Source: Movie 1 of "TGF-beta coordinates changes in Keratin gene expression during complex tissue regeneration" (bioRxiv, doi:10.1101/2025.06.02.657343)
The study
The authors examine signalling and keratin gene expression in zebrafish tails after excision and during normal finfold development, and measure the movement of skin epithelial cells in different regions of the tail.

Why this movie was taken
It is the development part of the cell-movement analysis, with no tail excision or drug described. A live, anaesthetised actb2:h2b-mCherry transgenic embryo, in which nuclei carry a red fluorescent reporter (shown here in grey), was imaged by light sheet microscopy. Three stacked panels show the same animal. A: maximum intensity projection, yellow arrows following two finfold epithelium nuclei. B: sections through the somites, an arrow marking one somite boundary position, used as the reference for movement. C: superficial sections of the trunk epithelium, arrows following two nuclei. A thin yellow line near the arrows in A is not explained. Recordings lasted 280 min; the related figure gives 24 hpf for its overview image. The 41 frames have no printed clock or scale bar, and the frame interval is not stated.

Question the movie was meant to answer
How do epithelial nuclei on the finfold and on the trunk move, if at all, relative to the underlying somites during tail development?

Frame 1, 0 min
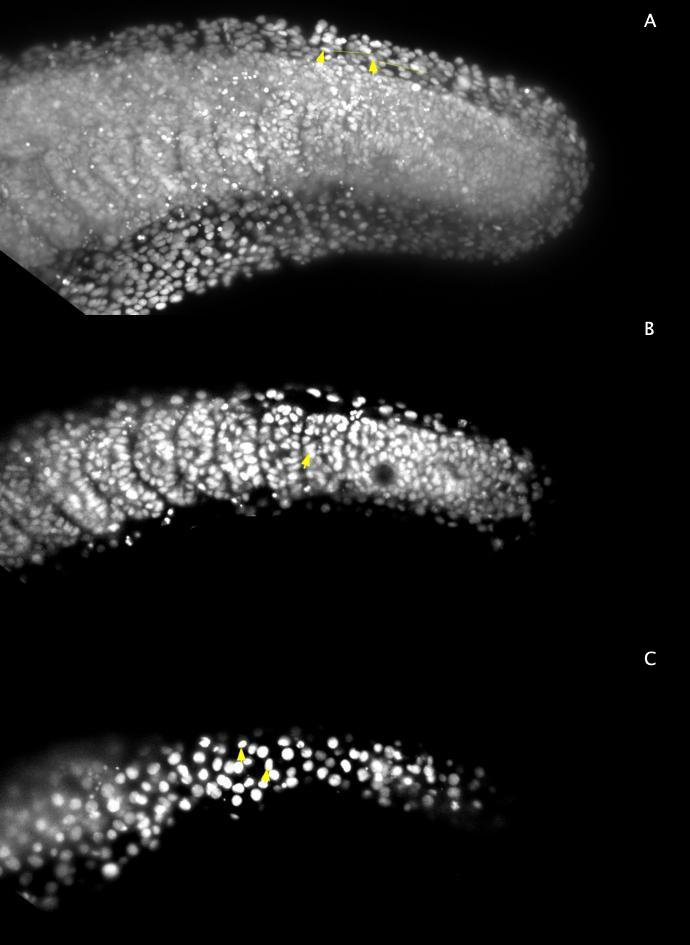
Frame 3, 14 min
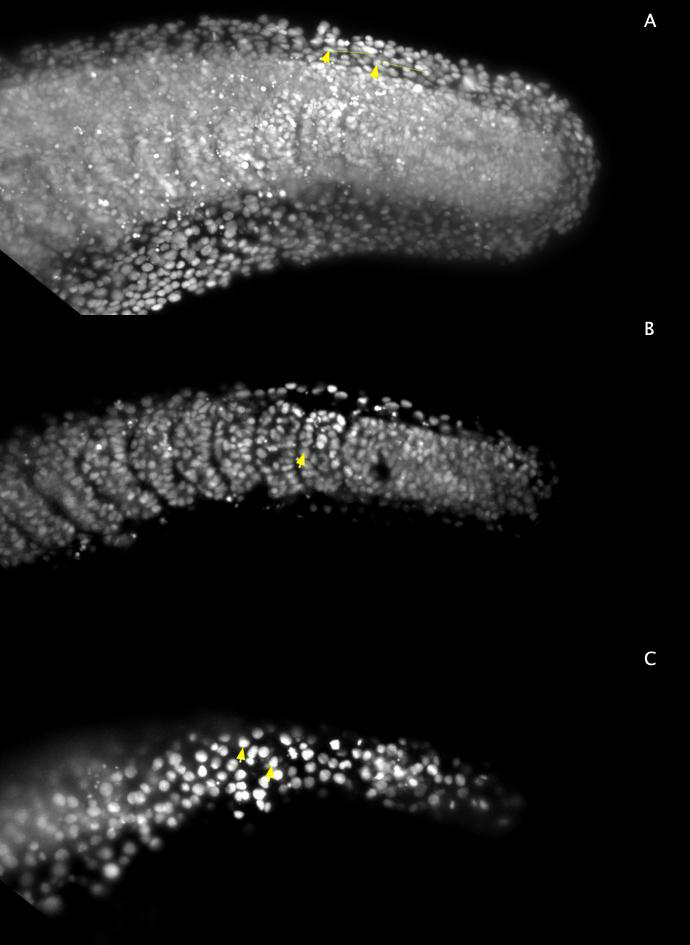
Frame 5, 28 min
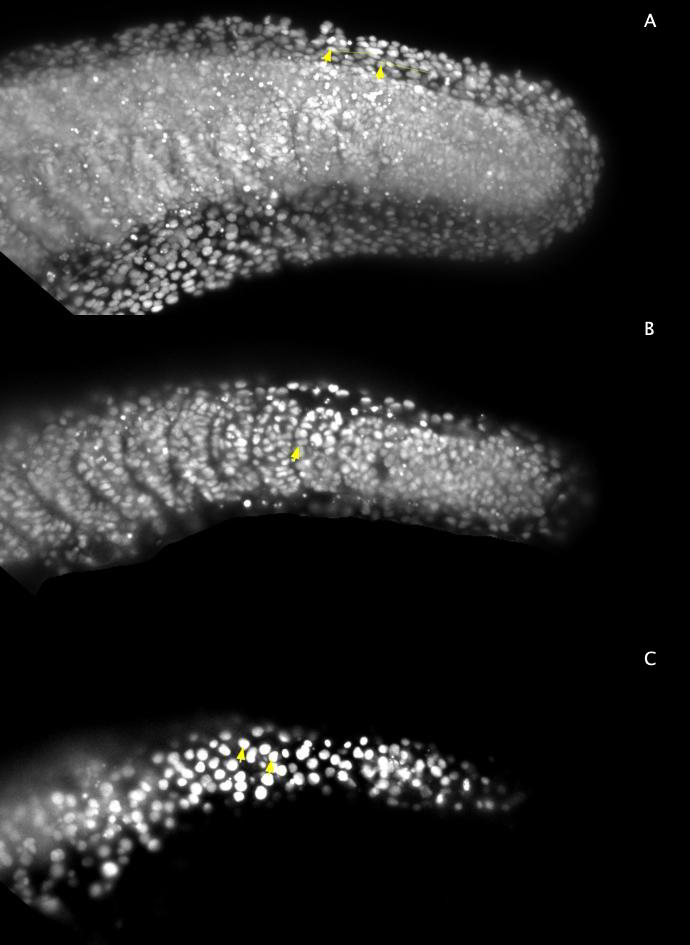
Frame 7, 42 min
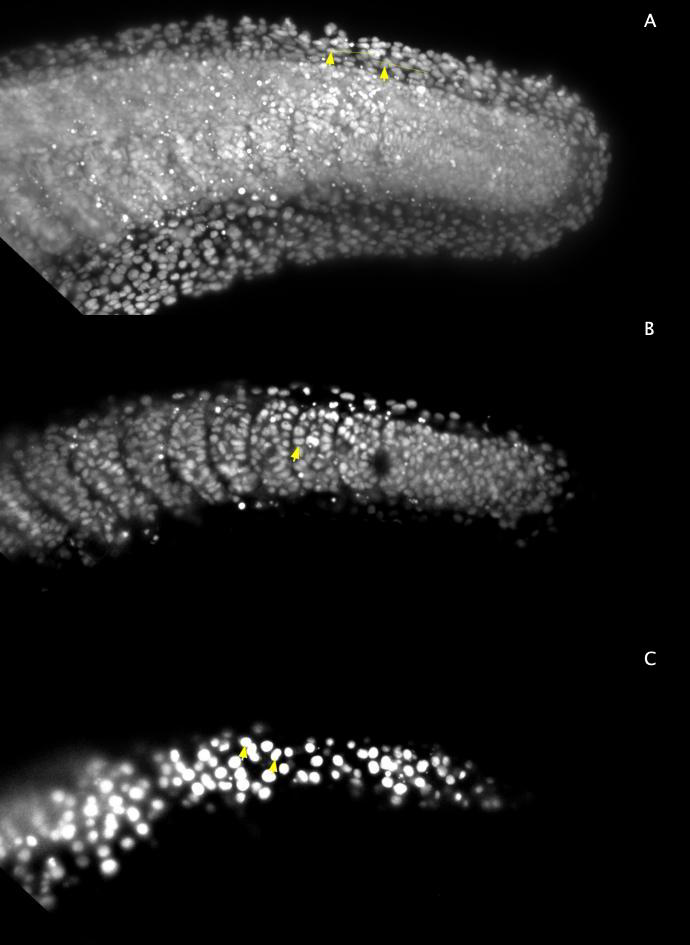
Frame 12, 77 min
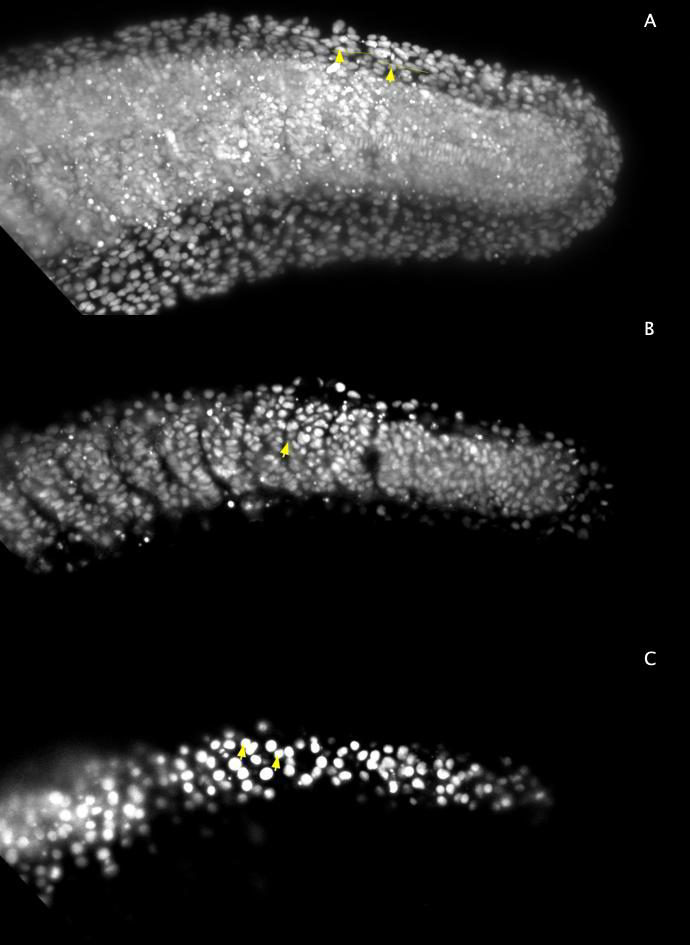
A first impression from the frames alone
The finfold-trunk difference may be a head-to-tail velocity gradient, not a tissue difference. Seen: the tracked trunk pair lies headward of the tracked finfold pair, and displacement rises in order from trunk pair to finfold pair to tail tip. Tissue identity and axial level are therefore confounded. A single skin sheet stretched toward the growing tip could give the same ranking. Against a smooth gradient, the finfold pair keeps nearly constant spacing, which suggests a coherent patch or a step in speed. The superficial section contains untracked flank nuclei at the finfold pair's axial level that could separate these.

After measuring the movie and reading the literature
Upper fin skin outruns flank at matched positions
In this one growing zebrafish tail, skin speed rises towards the tip and this explains roughly a third of the gap between the marked fin-fold and trunk nuclei; the rest remains when upper fin-fold nuclei are compared with flank nuclei at the same distance along the body, but it fades near the tip and is not found consistently on the lower fin fold.

As the tail of a one-day zebrafish embryo lengthens, its skin does not keep station with the muscle segments beneath. The source paper reports that finfold skin moves further than trunk skin and suggests a link to keratins. The first reader noticed that the marked finfold nuclei also lie nearer the tip, so tissue and position are confounded.

This is one fish with no second movie. Cause is untested, and two results limit any general rule: the excess disappears near the tip and is not consistent in the ventral finfold.

The confound is real. The trunk pair moves about 10 px tailward, the finfold pair 57 and the tip 85, while the reference somite boundary moves 44 px headward. Methods state no axial matching.

Untracked nuclei separate the two. Flank skin has a steep gradient, -1.0 to +1.8 px per frame along the tail; moving from the trunk pair's level to the finfold pair's adds about 13 px, roughly a third of the gap. At matched level the dorsal finfold still outruns the flank: 42 of 43 nucleus-windows at x=225-405, and a tissue term of 7-10 px per 14 intervals in all three windows. By the reader's own criterion, 'not a tissue difference' fails for the dorsal finfold, while axial inflation is supported.

Straightening of the tail could mimic this. All nine corrected regressions remain positive, but their size varies from 4 to 14 px, and at x=210-260 one correction leaves little. An imposed-shift test shows no tissue-specific tracking bias of the needed size, yet integrated finfold motion still falls short of the arrows, unexplained.

Tailward of x=405 only 12 of 23 dorsal nucleus-windows exceed the flank. Ventrally the count is 33 of 64, with an early tendency to lead and a later lag. A dorsal-only rule is therefore tentative, and after excision both finfolds advance alike.

That regeneration figure matters: its photoconverted stripe spans trunk and finfold at one level, so an axially matched tissue difference was already shown there. What remains is the same test in development, with the axial share measured. Skin-mesoderm offset is known in axolotl, later finfold expansion in zebrafish.

My inference, not tested, is a dorsal sheet sliding tailward past flank skin that stretches with the axis; the finfold is less stretched only after frame 14. The stated 15 um/h difference does not follow from Fig. 9h, which implies about 8.6.

The finding is a useful refinement of the paper's claim, and supports its main direction.

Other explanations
R1, axial gradient only, no tissue difference (first reader): predicts equal speed at equal x. Contradicted by 42 of 43 dorsal nucleus-windows at x=225-405; consistent with the tailward zone (12 of 23) and with the ventral finfold overall (33 of 64). About 0.06 for the dorsal side.
R2, tissue only, no axial part: contradicted by the flank profile, -1.0 to +1.8 px/frame. About 0.05.
R3, the tail straightening in the plane: explains most of the far-headward gap (x=110 falls from 1.53 to 0.20-0.82 px/frame) and much at x=210-260 under the shear correction (0.19, 23/40; 0.30, 25/40). At x=310-410 the excess survives all three corrections (0.55-1.04; 27/38 to 37/40). Simple dorsal-ventral averaging of raw values, which assumes symmetry, leaves only about 0.1-0.5 px/frame. About 0.08 as the main cause near the finfold pair.
R4, a single somite reference: boundaries shift -38 to -45 px at x=215-345, -32 (from frame 6) at 384 and -13 (from frame 12) at 410. With boundaries near each pair, finfold is about 95 and trunk about 49 px, still about 1.9-fold (inference).
R5, tracking bias: imposed-shift test gives no tissue-specific bias of the needed size. Layer mixing in the projection is untested.

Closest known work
Nearest: PMC12586446 (opened in passages; published version of the source): same movie, finfold>trunk; its regeneration stripe is axially matched, its developmental nuclei are not stated to be. Left as new: the matched-level comparison in development, the share due to axial position, and where the excess stops. PMC3527495 (opened): finfold epidermal velocity fields at 2-4 dpf, uncut and cut; later stage, no flank or somite comparison in passages read. PMC5773182 (opened): live presumptive epidermis at 20-26 somites moving from both sides to the midline, same results generally dorsal and ventral; mediolateral, not axial speed. PMC10177618 (opened): in axolotl, mesoderm shifts anteriorly relative to epidermis; same kind of offset, other species, no finfold-flank comparison. PMC4302845 (opened): distal fin basal cells elongated at 24-36 hpf; shape, not speed. PMC11845790, PMC8327291, PMC11829759: search openings only, zebrafish axis elongation in internal tissues.

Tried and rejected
Correlation of panel C to A failed (peaks about 0.07); C offset of 630 px is assumed from equal panel heights, B to A confirmed at 315 px, dx 0, in later frames. A horizontal C offset is therefore not directly excluded. First chaining script crashed. Panel B median flow under-reads somites (-25 against -44 px) because it probably pools tissues, so boundaries were traced and fin-minus-somite values in a check are too small. Full 41-frame chains were too few (1-3 per bin), though in the same direction. The far-headward gap was dropped as evidence because rotation explains most of it. 'Weakly stretched finfold' narrowed to frames 14-41 because frames 1-15 show no difference.

